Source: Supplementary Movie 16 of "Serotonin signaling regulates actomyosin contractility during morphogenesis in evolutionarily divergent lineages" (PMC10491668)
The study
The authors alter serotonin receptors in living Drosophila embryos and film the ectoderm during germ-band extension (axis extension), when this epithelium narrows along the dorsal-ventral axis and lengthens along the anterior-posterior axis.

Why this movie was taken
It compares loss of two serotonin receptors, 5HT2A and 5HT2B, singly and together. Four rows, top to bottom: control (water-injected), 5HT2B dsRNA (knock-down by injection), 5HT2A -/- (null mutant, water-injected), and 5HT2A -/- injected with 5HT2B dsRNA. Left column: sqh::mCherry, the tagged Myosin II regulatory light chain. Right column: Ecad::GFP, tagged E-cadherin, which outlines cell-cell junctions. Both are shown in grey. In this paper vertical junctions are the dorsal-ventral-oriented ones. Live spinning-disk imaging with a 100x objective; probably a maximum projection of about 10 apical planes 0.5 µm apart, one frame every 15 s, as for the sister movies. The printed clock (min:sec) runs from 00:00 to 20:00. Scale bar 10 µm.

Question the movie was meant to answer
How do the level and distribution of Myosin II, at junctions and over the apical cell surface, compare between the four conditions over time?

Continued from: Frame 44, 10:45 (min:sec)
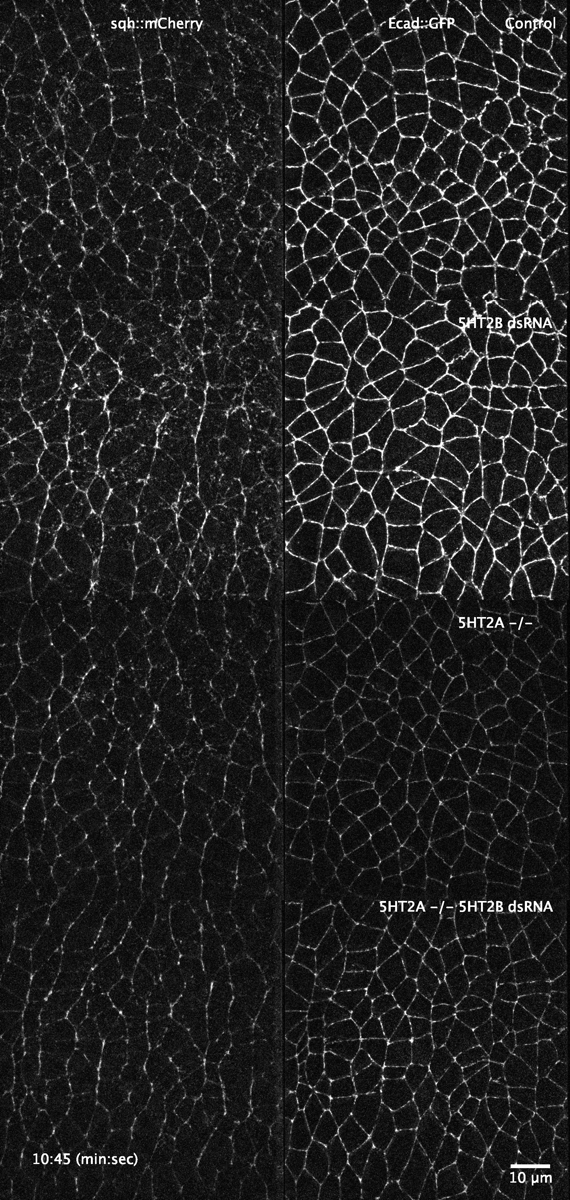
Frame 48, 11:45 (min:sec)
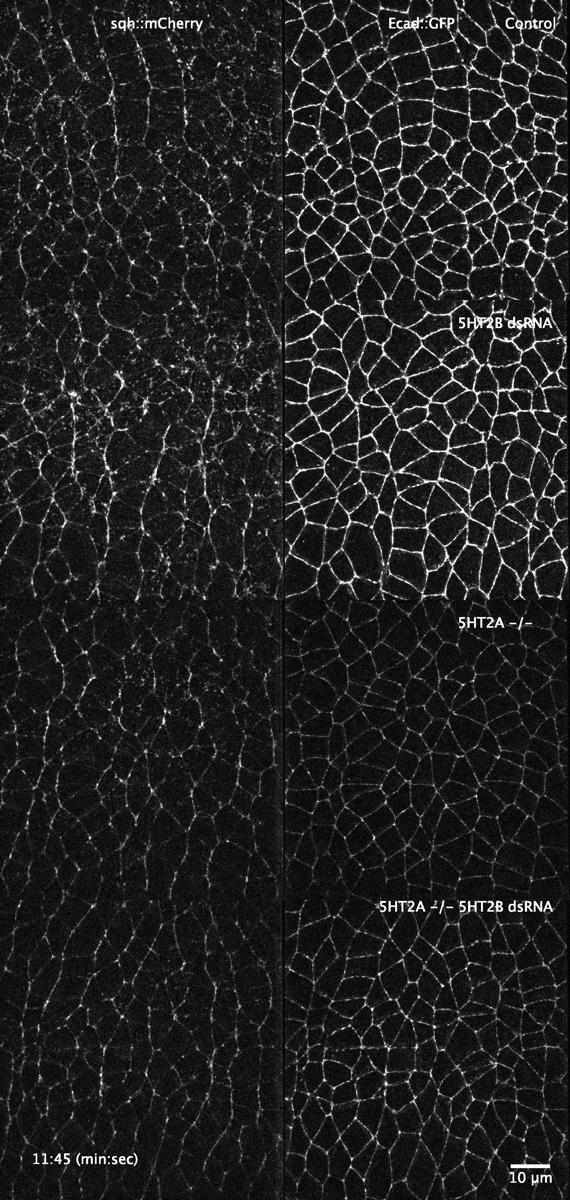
Myosin II in the 5HT2B-depleted cells is surging again. Motor gathers into coarse foci over several apices from about 11:15 and is brightest and most clustered by 11:45, roughly two minutes after the previous surge, so medial loading recurs and climbs rather than declining. One compact focus coincides with a narrow cell on which several wedge-shaped neighbours converge. That cell's apex stays at about 40 µm² throughout, so local contraction is loading the site before it visibly closes it, and the fan of contacts predates this focus. A wavy contact nearby straightens, while others bend. Dorsal-ventral cables persist beside the surge, and one four-cell group away from the fan gains an anterior-posterior contact.

Control cells also strengthen vertical segments and apical puncta, narrowing but not closing the gap. 5HT2A mutant cells gain only small local puncta beside bright vertical segments, and doubly depleted cells keep thin lines with one brighter stretch, so neither matches the medial surge, although both keep exchanging neighbours.

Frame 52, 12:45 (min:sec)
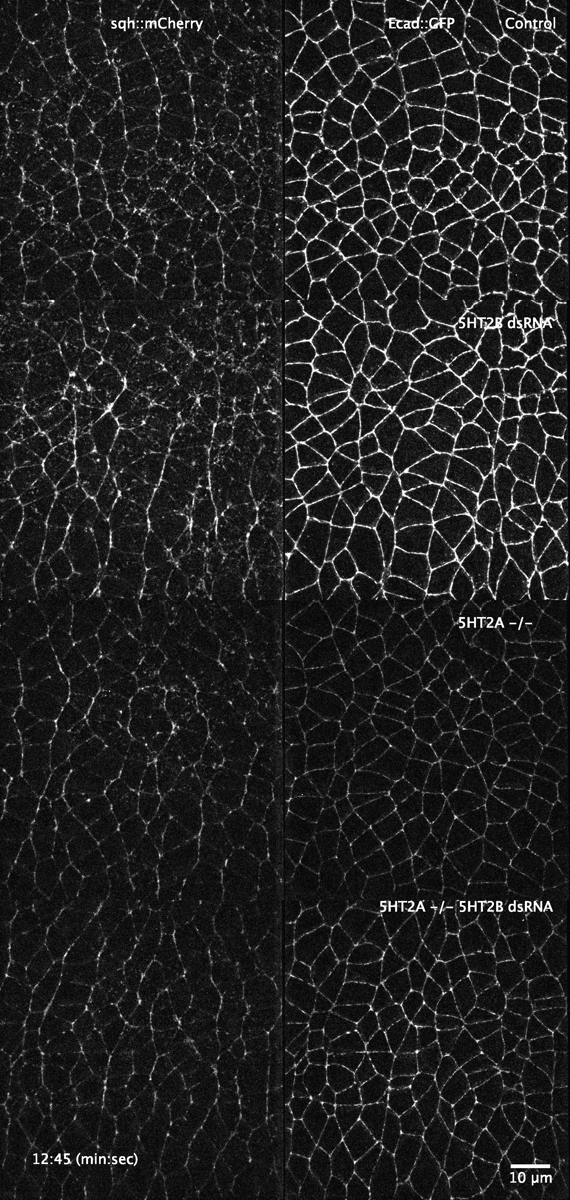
The narrow cell in the fan now constricts in the 5HT2B-depleted tissue, following the medial surge that loaded it. Its apex shrinks from about 40 to 32 µm² within the minute, a steady change that supports local contraction better than passing flicker does. The coarse apical foci break into smaller ones, but the medial pool as a whole stays near its surge level. By 12:45 motor is also concentrated on a short, oblique E-cadherin contact beside the fan, and the dorsal-ventral cables remain continuous. Motor on the flanking junctions may help close the narrow cell, though the fan does not resolve into a new anterior-posterior contact, and the loaded contact does not clearly shorten.

5HT2A mutant cells gather a local medial cluster, brightest around 12:15 to 12:30, which then disperses to leave Myosin II outlining one rounded apex. Medial pulsing is therefore possible without 5HT2A; only the broad, strong surge is missing. Control cells keep gaining motor on vertical junctions overall, with scattered puncta between them, and a few cells exchange neighbours. In doubly depleted cells the lines stay thin and polarised.

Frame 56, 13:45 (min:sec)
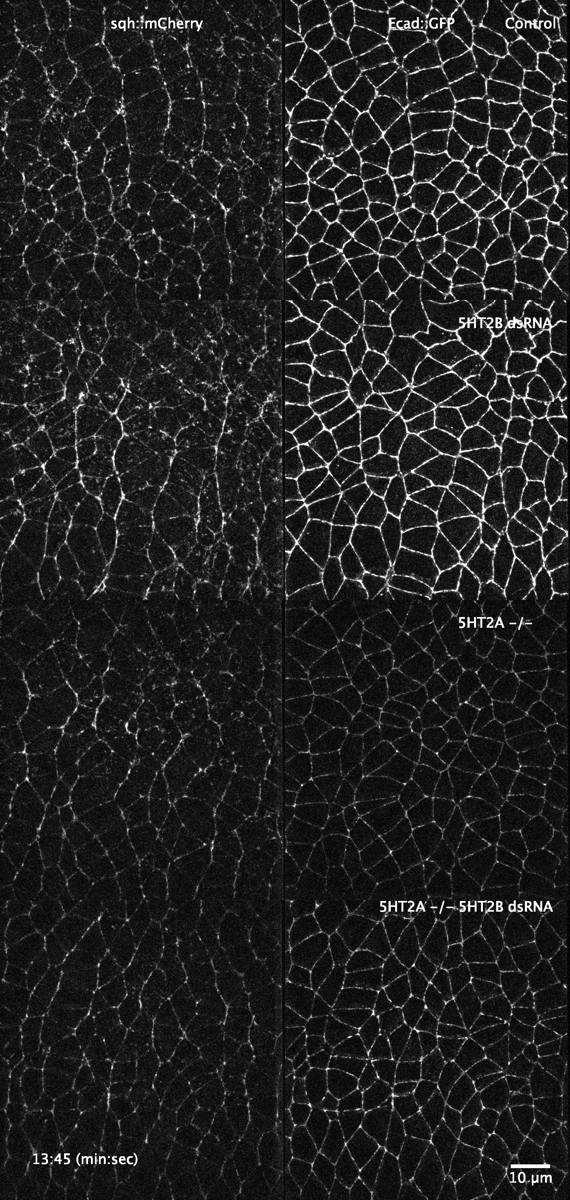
Medial Myosin II in the 5HT2B-depleted cells dips and reloads, while dorsal-ventral junctions stay evenly loaded. Apical foci thin by about a quarter around 13:15 to 13:30 and are back by 13:45. The oblique contact loses its exceptional load as motor lies along longer vertical lines. The narrow cell in the fan stops closing and rounds into a slightly wider apex, recovering from about 32 to 37 µm², so the constriction was partly reversible. Its neighbours' E-cadherin contacts remain crowded below it. A few cell widths away, a four-cell group completes an exchange and grows an anterior-posterior contact. Contraction with only a weak ratchet could explain why the fan itself does not.

Control cells now carry clearer vertical lines several cells long and fewer conspicuous puncta in places, so polarised recruitment is strengthening there too, with neighbour exchanges continuing. In 5HT2A mutant cells, the ring around the rounded apex breaks up and motor brightens on a few nearby vertical segments, with local puncta remaining. Doubly depleted cells keep faint, beaded lines with one brighter stretch, and still build little medial Myosin II.

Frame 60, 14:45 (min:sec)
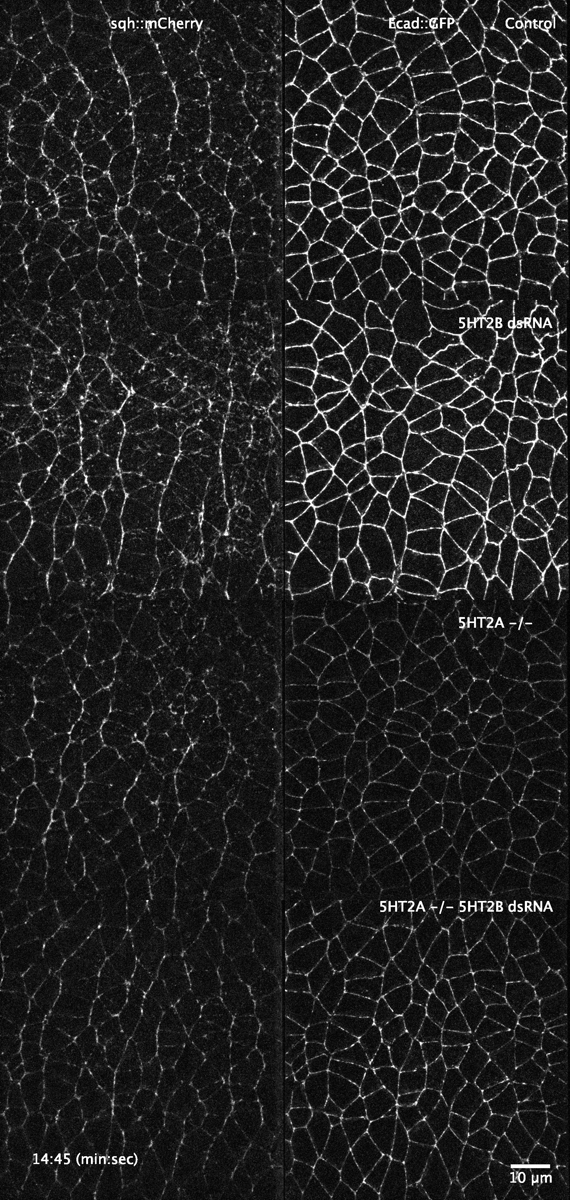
Control cells make their largest step in junctional Myosin II: vertical lines strengthen until their average load is about nine-tenths of that in 5HT2B-depleted cells, with little change over control apices. Polarised recruitment in control is therefore catching up, while the medial difference remains.

Myosin II in the 5HT2B-depleted cells is shifting its contraction to a new site. The dorsal-ventral lines stay several cells long but look thinner and more even, and finer speckle spreads across apices near the fan. Meanwhile motor gathers into medial foci over a few cells well away from the fan. There, E-cadherin contacts crowd toward a shared vertex, and two of the loaded apices lose about a fifth to a quarter of their area, so a local pulse is probably drawing them in. The fan's narrow cell tightens again, and the fan persists without a clear new anterior-posterior contact.

5HT2A mutant cells keep vertical lines while their local puncta regroup. Doubly depleted cells remain polarised and weak, with almost no medial pool.

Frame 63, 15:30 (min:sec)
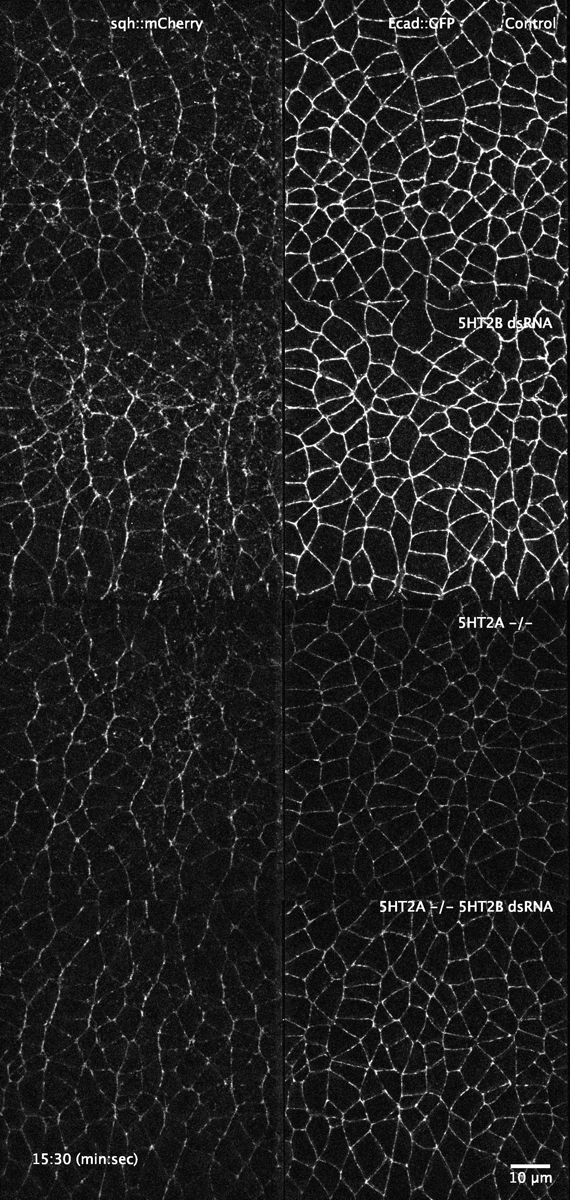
Myosin II in the 5HT2B-depleted cells is relocating its contraction again. The medial foci away from the fan disperse into finer speckle, while motor builds into coarser foci and brighter junction segments around the fan of wedge-shaped cells. E-cadherin contacts follow: where the foci have faded, a pinched apex beside the shared vertex becomes rounder and wider, whereas the narrow cell in the fan shrinks further, to about 30 µm². The 14:45 narrowing was therefore at least partly elastic, probably because the pulse ended before its junctions were stabilised at a shorter length. The sheet remains connected, and neither site opens a clear new anterior-posterior contact. At the margin of this tissue, one cell with little Myosin II has a broad, smooth apex of about 100 µm², nearly three times the typical size; early mitotic rounding is possible.

Control cells hold their strengthened vertical lines among scattered puncta and bright vertices, and at least four groups of cells exchange neighbours within this interval. In 5HT2A mutant cells, local puncta gather beside a dorsal-ventral line, again without a broad surge. Doubly depleted cells keep thin, beaded but polarised lines and almost no medial pool.

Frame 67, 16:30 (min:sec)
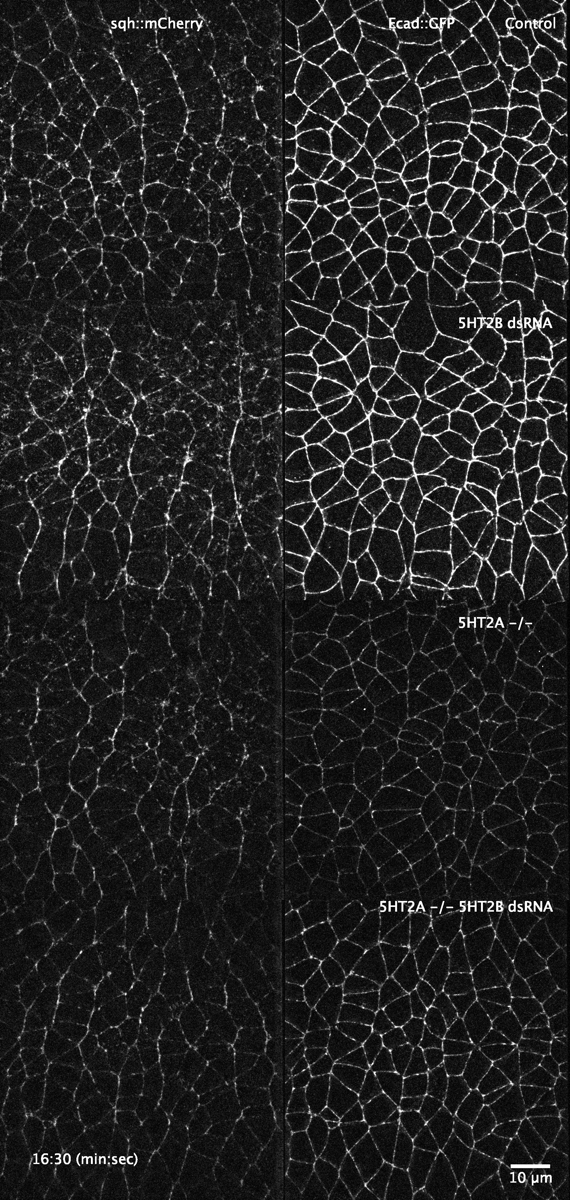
Another medial Myosin II pulse rises and falls in the 5HT2B-depleted cells. Apical foci are most extensive around 16:15, then the coarse foci around the fan of wedge-shaped cells break into finer speckle by 16:30, while dorsal-ventral lines stay long and continuous. On the opposite side of this tissue from the fan, one strong line lengthens. The motor also gathers into a compact focus at an E-cadherin vertex, where a short contact seems to shorten slightly; the focus probably pulls on it locally.

The apices that narrowed around 14:45 are now close to their former size, so that contraction was almost fully reversed once its motor dispersed. The fan's narrow cell stays small, and no new anterior-posterior contact clearly opens there.

Control cells keep continuous vertical lines amid persistent puncta, with no further rise. 5HT2A mutant lines become more interrupted, though one short segment and local puncta remain. Doubly depleted lines fade slightly but stay polarised; bleaching or focus could contribute to so small a drop. Cells in both of these epithelia still exchange neighbours.

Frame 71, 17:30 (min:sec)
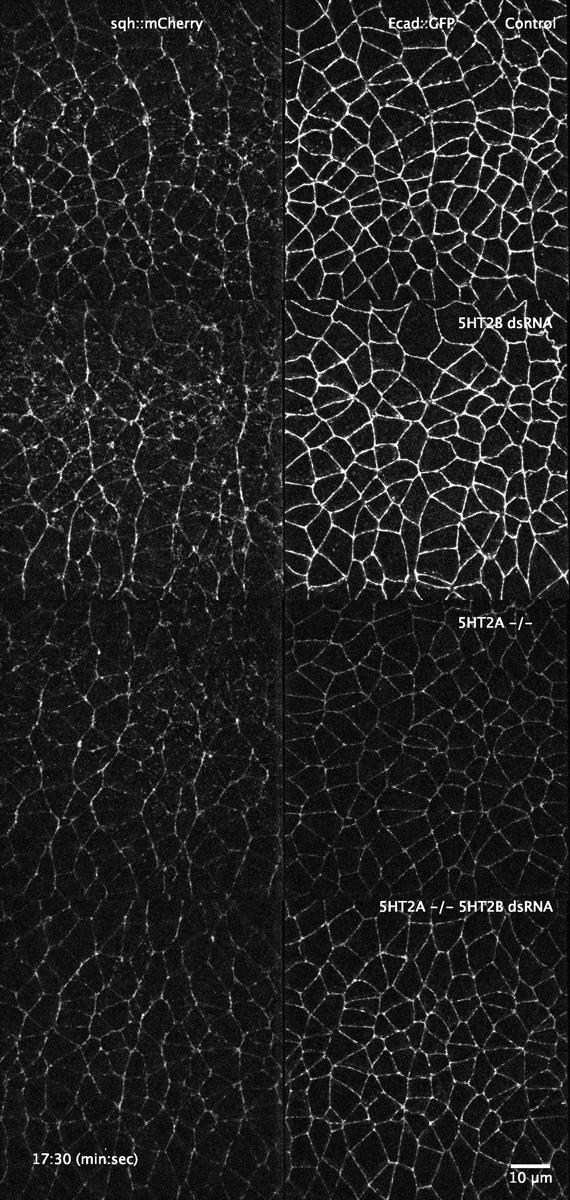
Myosin II in the 5HT2B-depleted cells runs through another short medial pulse while its dorsal-ventral lines stay strong. Coarser foci return over apices around the fan of wedge-shaped cells and ease again by 17:30. The compact focus at the vertex on the opposite side disperses, leaving a beaded line, so it was another brief pulse rather than a stable anchor. The fan's narrow cell stays small, and I still see no clear new anterior-posterior contact growing from it.

At one margin of this tissue, E-cadherin contacts crumple progressively from about 17:00 but stay connected, as contacts there had already done around 13:45 to 14:45 before straightening. Myosin II there is not conspicuously high, and the broad, rounding cells are close by, so compression by expanding neighbours is now the more likely cause; in this ectoderm, mitotic rounding is thought to compress adjacent cells (PMC11165716). Local contraction or tilt remains possible.

Control cells build brighter foci along vertical lines. In 5HT2A mutant cells, an earlier bright segment fades as compact foci appear on other junctions, without a broad medial surge. Doubly depleted cells keep thin, polarised lines with little medial motor. Neighbour exchange continues in both.

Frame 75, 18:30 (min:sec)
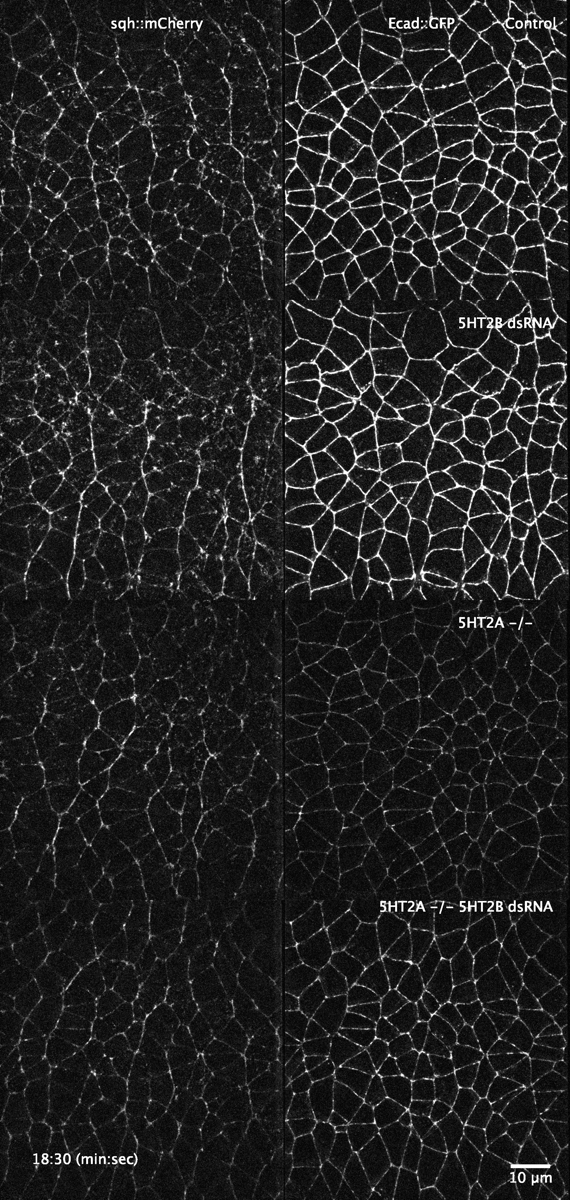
Another medial Myosin II pulse builds and ends in the 5HT2B-depleted cells. Medial motor gathers away from the fan around 18:00 to 18:15, then thins by 18:30, when dorsal-ventral lines stand out more and foci brighten at several vertices near the fan. E-cadherin contacts close to that pulse buckle and then partly straighten, consistent with brief apical contraction slackening junctions. In the same part of the tissue a four-cell group grows a new anterior-posterior contact.

The crumpled contacts at the tissue margin straighten within about 30 s and stay connected, so that deformation was transient. The fan's narrow cell widens slightly until about 17:45, then contracts to about 28 µm², its smallest so far, while its neighbours keep converging without resolving. It has therefore lost area over several minutes despite its rebounds.

Control cells hold their vertical lines among persistent puncta. 5HT2A mutant cells lose earlier bright foci but join motor along one long line, so junctional recruitment also turns over without this receptor. Doubly depleted cells stay weakly polarised, with almost no medial pool.

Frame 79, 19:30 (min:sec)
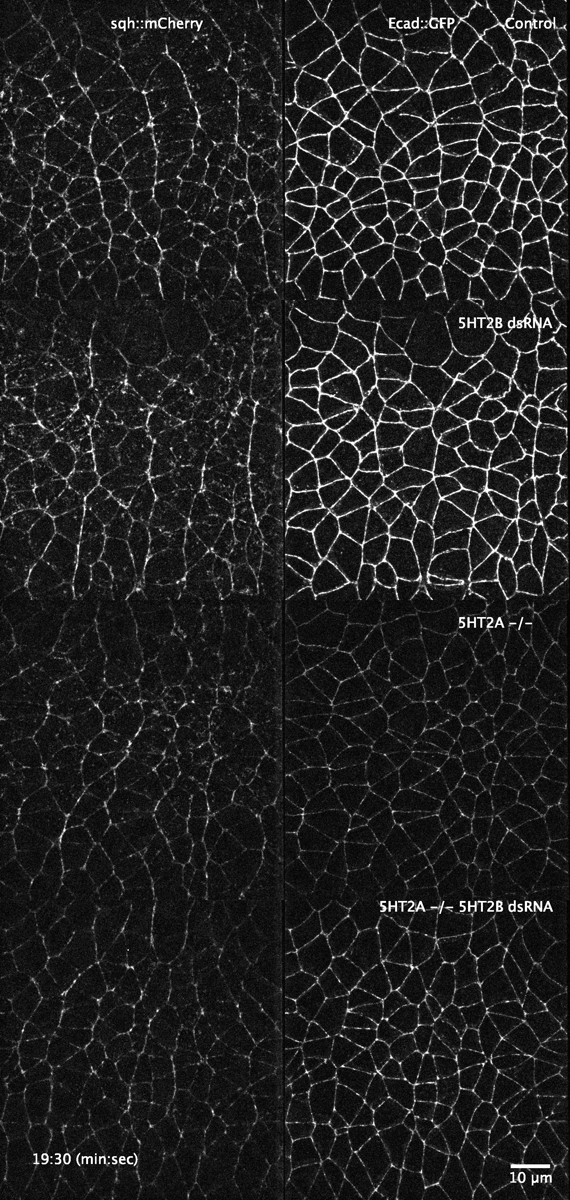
Another brief medial Myosin II pulse subsides in the 5HT2B-depleted cells. Coarse foci persist around the fan of wedge-shaped cells until about 19:00, then break into finer speckle, leaving dorsal-ventral lines easier to see by 19:30, although their load has not risen. The fan's narrow cell reopens from about 28 to 33 µm² as the pulse fades. E-cadherin contacts still converge at the fan, and some small apices nearby keep wavy outlines, so deformation outlasts the local motor peak. The fan shows no clear new anterior-posterior contact.

At the margin of this tissue, a second cell now resembles the one that has been broad and rounded for several minutes: both have smooth, wide apices and little Myosin II, and some of their E-cadherin contacts dim. Early mitotic rounding fits, since ectodermal cells here are known to widen from about 12 min before cytokinesis (PMC11165716). No division is visible, and tilt out of focus could add to the dimming.

Control cells keep long, continuous vertical lines with fewer conspicuous puncta. 5HT2A mutant cells lose a bright vertex focus after 18:45, yet keep a long oblique line and a few local puncta. Doubly depleted cells remain weakly polarised, with almost no medial pool.

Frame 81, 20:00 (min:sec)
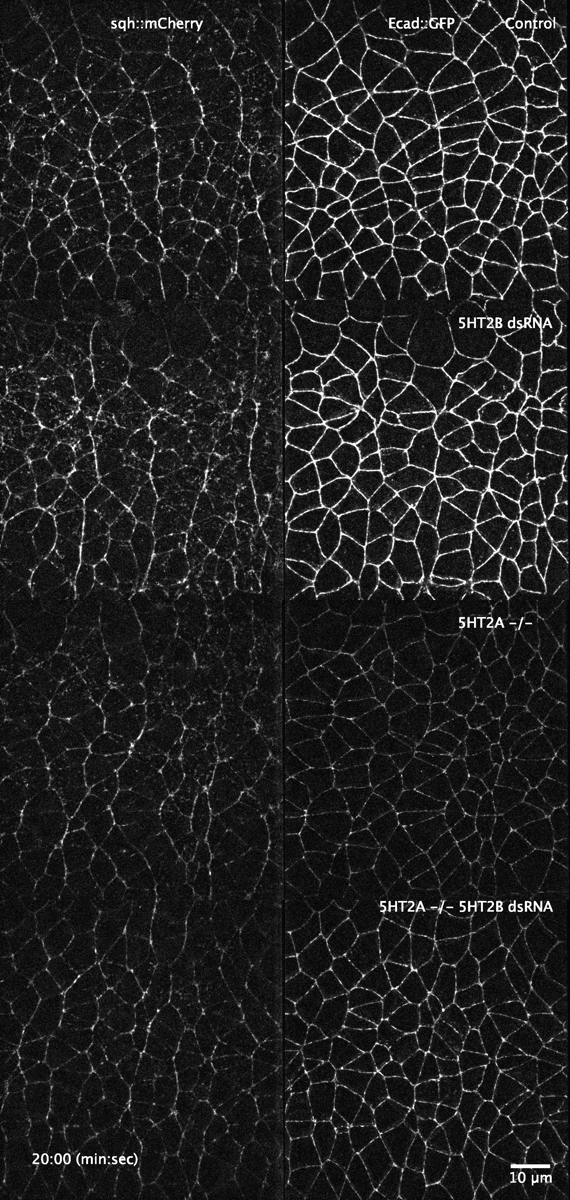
Medial Myosin II in the 5HT2B-depleted cells dips at 19:45 and partly recovers as the movie ends, so apical contraction is still fluctuating. Speckle returns over apices around the fan of wedge-shaped cells and elsewhere, while nearby dorsal-ventral lines become more beaded. E-cadherin contacts around a small rounded apex away from the fan stay wavy and crowd closer, probably because medial contraction is slackening them. The fan still shows no clear new anterior-posterior contact.

The broad margin cells keep smooth, rounded outlines and little Myosin II, which favours mitotic rounding over tilt, though neither divides.

Control lines become more beaded among puncta. In 5HT2A mutant cells, the long oblique line loses continuity as a vertex focus brightens; doubly depleted cells stay weakly polarised. Throughout, 5HT2B depletion raised both Myosin II pools, most clearly the medial one by the end because control junctions have nearly caught up, and losing 5HT2A as well prevented the excess. All four epithelia narrowed and lengthened, by about 1.6 to 1.9-fold along the anterior-posterior axis, so intercalation ran under every condition. Probably 5HT2A promotes and 5HT2B restrains recruitment, while polarity has another source; single embryos limit that inference.

